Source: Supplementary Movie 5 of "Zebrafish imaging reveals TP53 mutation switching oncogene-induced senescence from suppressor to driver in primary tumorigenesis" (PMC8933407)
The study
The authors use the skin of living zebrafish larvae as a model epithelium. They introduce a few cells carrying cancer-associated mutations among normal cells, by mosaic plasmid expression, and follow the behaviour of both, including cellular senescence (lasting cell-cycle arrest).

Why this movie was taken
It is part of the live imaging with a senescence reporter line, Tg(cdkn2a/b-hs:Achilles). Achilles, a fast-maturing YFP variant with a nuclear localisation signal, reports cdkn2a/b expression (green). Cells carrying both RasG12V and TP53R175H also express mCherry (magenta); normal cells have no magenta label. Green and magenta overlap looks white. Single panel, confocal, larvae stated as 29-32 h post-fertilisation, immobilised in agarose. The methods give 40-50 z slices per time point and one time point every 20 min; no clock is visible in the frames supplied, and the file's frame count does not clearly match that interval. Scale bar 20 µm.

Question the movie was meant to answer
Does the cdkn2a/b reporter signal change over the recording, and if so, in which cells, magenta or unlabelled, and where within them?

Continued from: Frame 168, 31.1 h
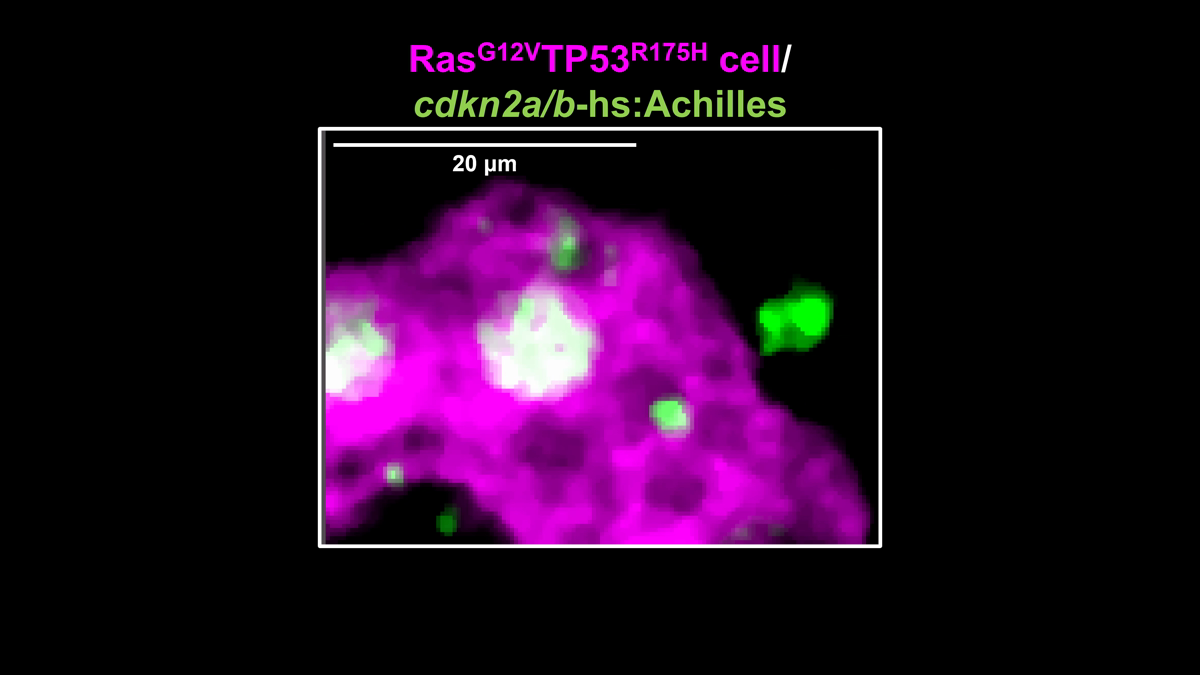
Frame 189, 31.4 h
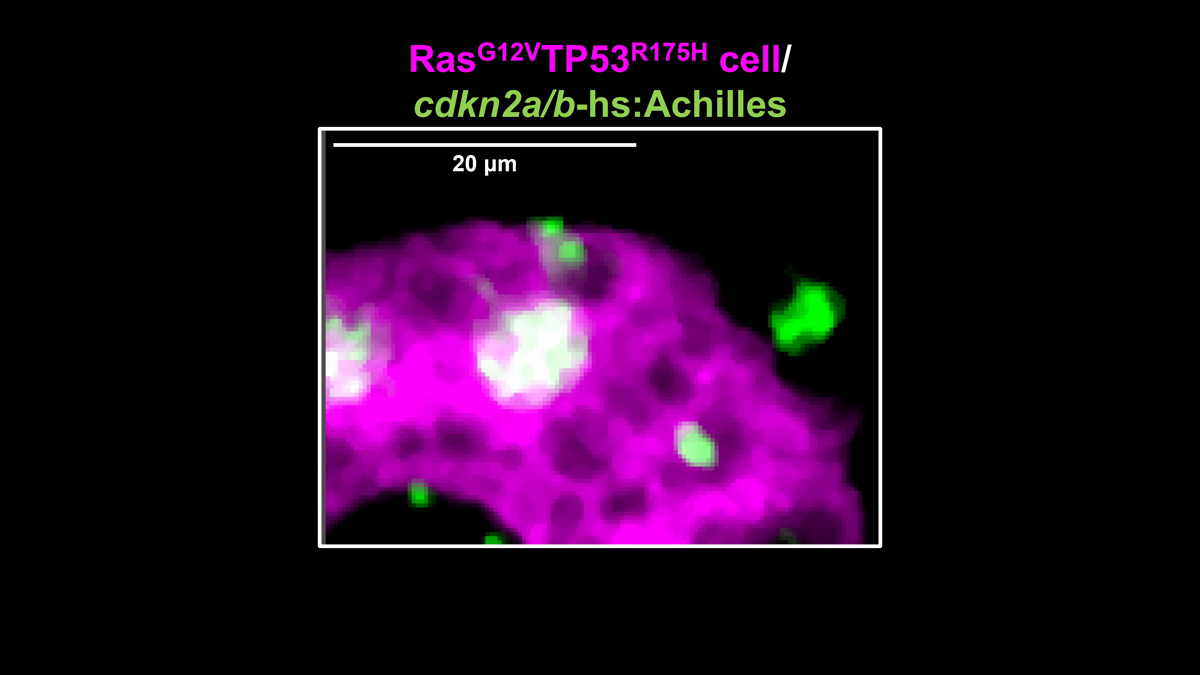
The mutant cell is redistributing its edge: the outer protrusion that advanced by 31.1 h has withdrawn about 3 µm, while the margin facing the outside Achilles body has filled its hollow and grown a small spike. This reversible spreading probably reflects local actin remodelling. As the outer edge withdrew, the Achilles cluster beneath it resolved into two spots, one at the margin and one just inside, next to a dark vacuole-like compartment. I should therefore withdraw my uptake reading at 31.1 h: the cell may have temporarily spread over debris without engulfing it.

The small Achilles-rich body is now elongated and about 7 µm from the nucleus, so it moves independently; vesicle, engulfed fragment and micronucleus all remain possible.

mCherry-rich gaps again interrupt nuclear Achilles, and less than half of the nucleus is at the display ceiling. Reporter signal persists but is no longer flat: it appears to decline modestly, through lower output, bleaching or a shift in depth.

In unlabelled territory, the compact Achilles body holds nearly all the signal it had at 31.1 h and is now less divided. Its persistence at a raised level, while the mutant nucleus dims, argues against a general brightening of the image and keeps a neighbour's reporter-positive nucleus as the leading reading.

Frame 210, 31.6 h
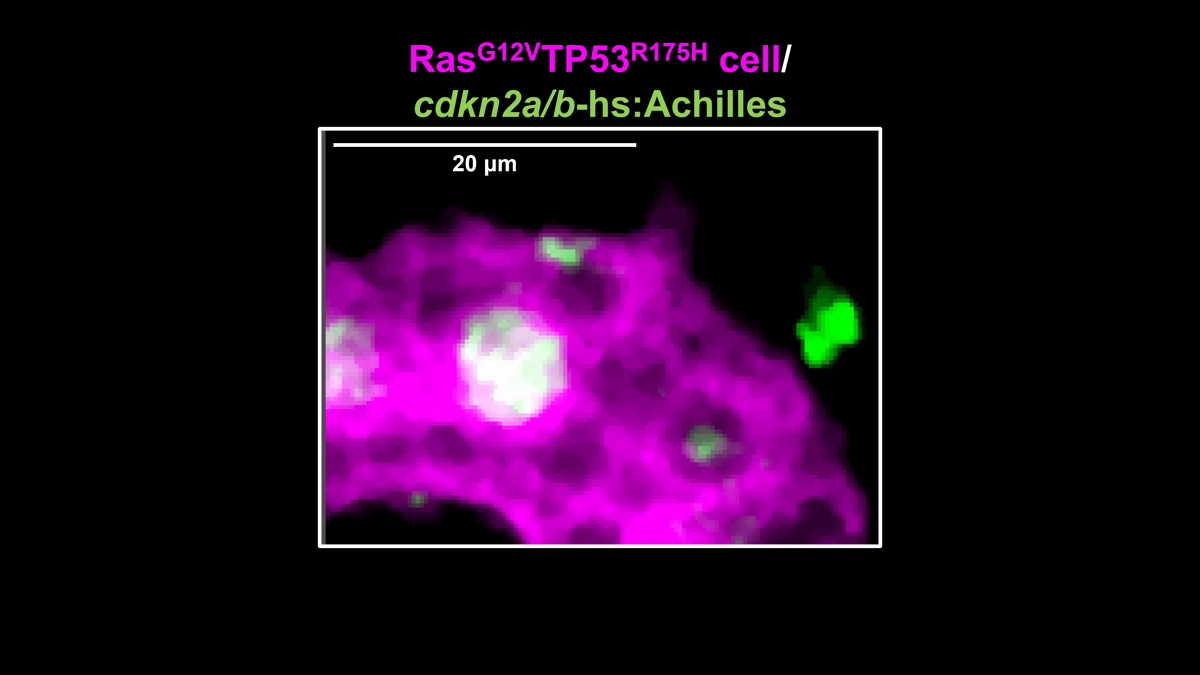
The mutant cell's small Achilles-rich body now looks like cargo in a vacuole: it sits inside a rounded, mCherry-poor compartment about 5 µm across, next to where one lay at 31.4 h, and its Achilles has dropped sharply. This favours an engulfed or autophagic fragment over a micronucleus. Acidification or digestion could dim Achilles, since YFPs are generally acid-sensitive, but the field-edge nucleus-like structure and puncta near the concave margin dim too, so a depth shift may contribute. Other vacuole-like compartments also remain large, so the mutant cytoplasm is becoming more vacuolated.

The nucleus has shifted nearly 2 µm and rounded up, with a dimmer patch on its outer side. Only about a third of it is still at the display ceiling, compared with three-quarters at 30.3 h, so its visible Achilles is falling modestly rather than rising.

The cell has withdrawn the spike near the outside body and raised another, about 3 µm long, on its outer edge, while the two edge spots now form one streak inside the margin. In unlabelled territory, the Achilles body keeps its raised signal after moving nearly 2 µm and extending a faint point. Sustained reporter fits a neighbour's nucleus, but this mobility also fits a phagocyte.

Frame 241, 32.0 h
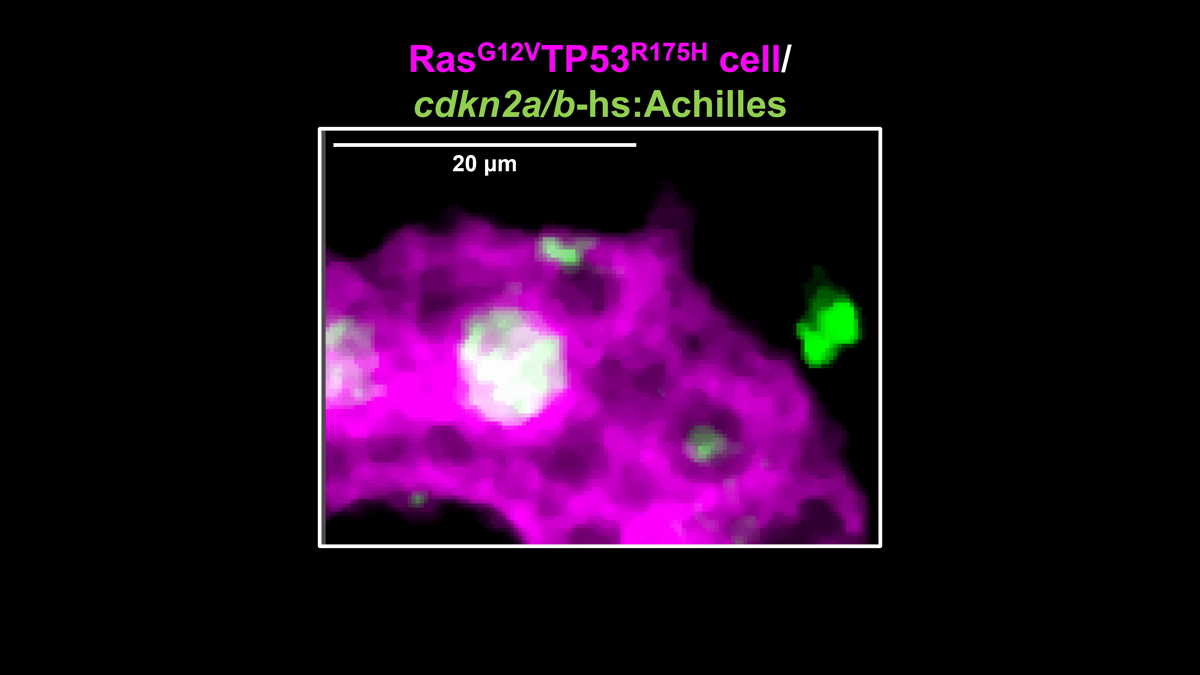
The mutant cell and the body outside it show no change over this interval, because the 31.6 h image is simply held on screen; edge, vacuoles, nucleus and spike are identical. In a cell that had reshaped its margin and moved vesicles at every earlier step, this stillness is no evidence of arrest, and it cannot test whether the vacuole's Achilles keeps fading, so digestion remains a guess.

Across the recording, the mutant nucleus stays strongly Achilles-positive from the first frame. This supports sustained cdkn2a/b regulatory activity or a long-lived reporter protein; saturation hides any early rise, and the later images show a modest fall. The clear increase is in unlabelled territory: puncta at 29.5 h fill into a persistent, mCherry-free body about 5 µm across, with roughly 2.5 times the signal by 31.1 h and little change afterwards. A neighbour's nucleus switching on the reporter is the leading reading. The body's small size, lobed outline and movement leave a phagocyte or debris possible, and senescence itself is not shown.

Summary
RasG12V drives growth signalling, and from other work can also provoke p16-type CDK inhibitors, which block CDK4/6 and can hold cells in G1 (PMC1838411). TP53R175H compromises p53, but this second brake can remain available. Here the mutant cell had already switched the reporter on at 29.0 h, with Achilles concentrated in a nucleus about 9 µm across. That nucleus stayed strongly positive while deforming and becoming patchy.

The main change came in unlabelled territory. Achilles puncta appeared beside the mutant cell at 29.5 h, filled into one mCherry-free body about 5 µm across by 30.1 h, brightened until 31.1 h apart from a dip at 30.6 h, then held. Meanwhile the mutant cell repeatedly extended and withdrew its edge, and rounded vacuole-like compartments enlarged from 31.1 h. A small Achilles-rich body, separate from the nucleus by 29.5 h, moved independently and was dim inside one such compartment by 31.6 h. The file holds only eleven images, the last repeated to the end; at 20 min each they span 3 h 20 min, so the labelled times are compressed.

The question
Yes, the reporter changes, and the increase is in unlabelled territory. The outside patch goes from nothing visible at 29.3 h to a clear signal at 29.5 h, then rises about 2.5-fold by 31.1 h while its span stays near 5 µm. Filling of a constant footprint without mCherry is what reporter build-up in a neighbour's nucleus should look like, and the authors' movie description calls it that. I take it as the leading reading with moderate confidence. Against it, the body is about half the mutant nucleus's width, lobed, and moves about 7 µm. In the companion movie, where a mutant nucleus fills from specks over hours, similarly sized bright bodies also drift about without becoming nuclei.

In the mutant cell, Achilles is strongest in the nucleus throughout, with a second nucleus-like structure at the field edge and smaller cytoplasmic bodies. No onset or rise is readable there because the signal starts near the display ceiling. The share of the nucleus at the ceiling falls from about three-quarters to one-third between 30.3 and 31.6 h, so a modest decline is likely, from reporter, bleaching or depth. Dim neighbours may be hidden by the black background, and arrest was not tested.

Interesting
First, if the outside body is a neighbour's nucleus, the mutant cell may be inducing it. Senescent cells can transmit senescence through secreted factors (PMC10049022), but nothing here reports a signal, and one neighbour cannot show cause. Leukocytes also gather around Ras-transformed skin cells in zebrafish (PMC3001901). Nuclear, neighbour-membrane and macrophage markers, with mosaics lacking the oncogenes, would separate these.

Second, the mutant territory may be binucleate: two nucleus-like bodies lie about 13-14 µm apart within continuous mCherry, with no visible boundary, and the second is smooth-edged and rich in mCherry. The p16-Rb pathway can block cytokinesis (PMC1838411), but cell fusion or two abutting mutant cells would look the same. Confidence is low; membrane and histone markers over a wider field would decide.

Third, the enlarging vacuoles may be macropinosomes, which Ras activity and senescence can both promote (PMC7948989). The small Achilles-rich body dimming inside one could be a nuclear fragment or engulfed debris being digested, with low to moderate confidence. A fluid-phase tracer, Lamp1 and lamin markers, and an acid-insensitive reporter would test this.

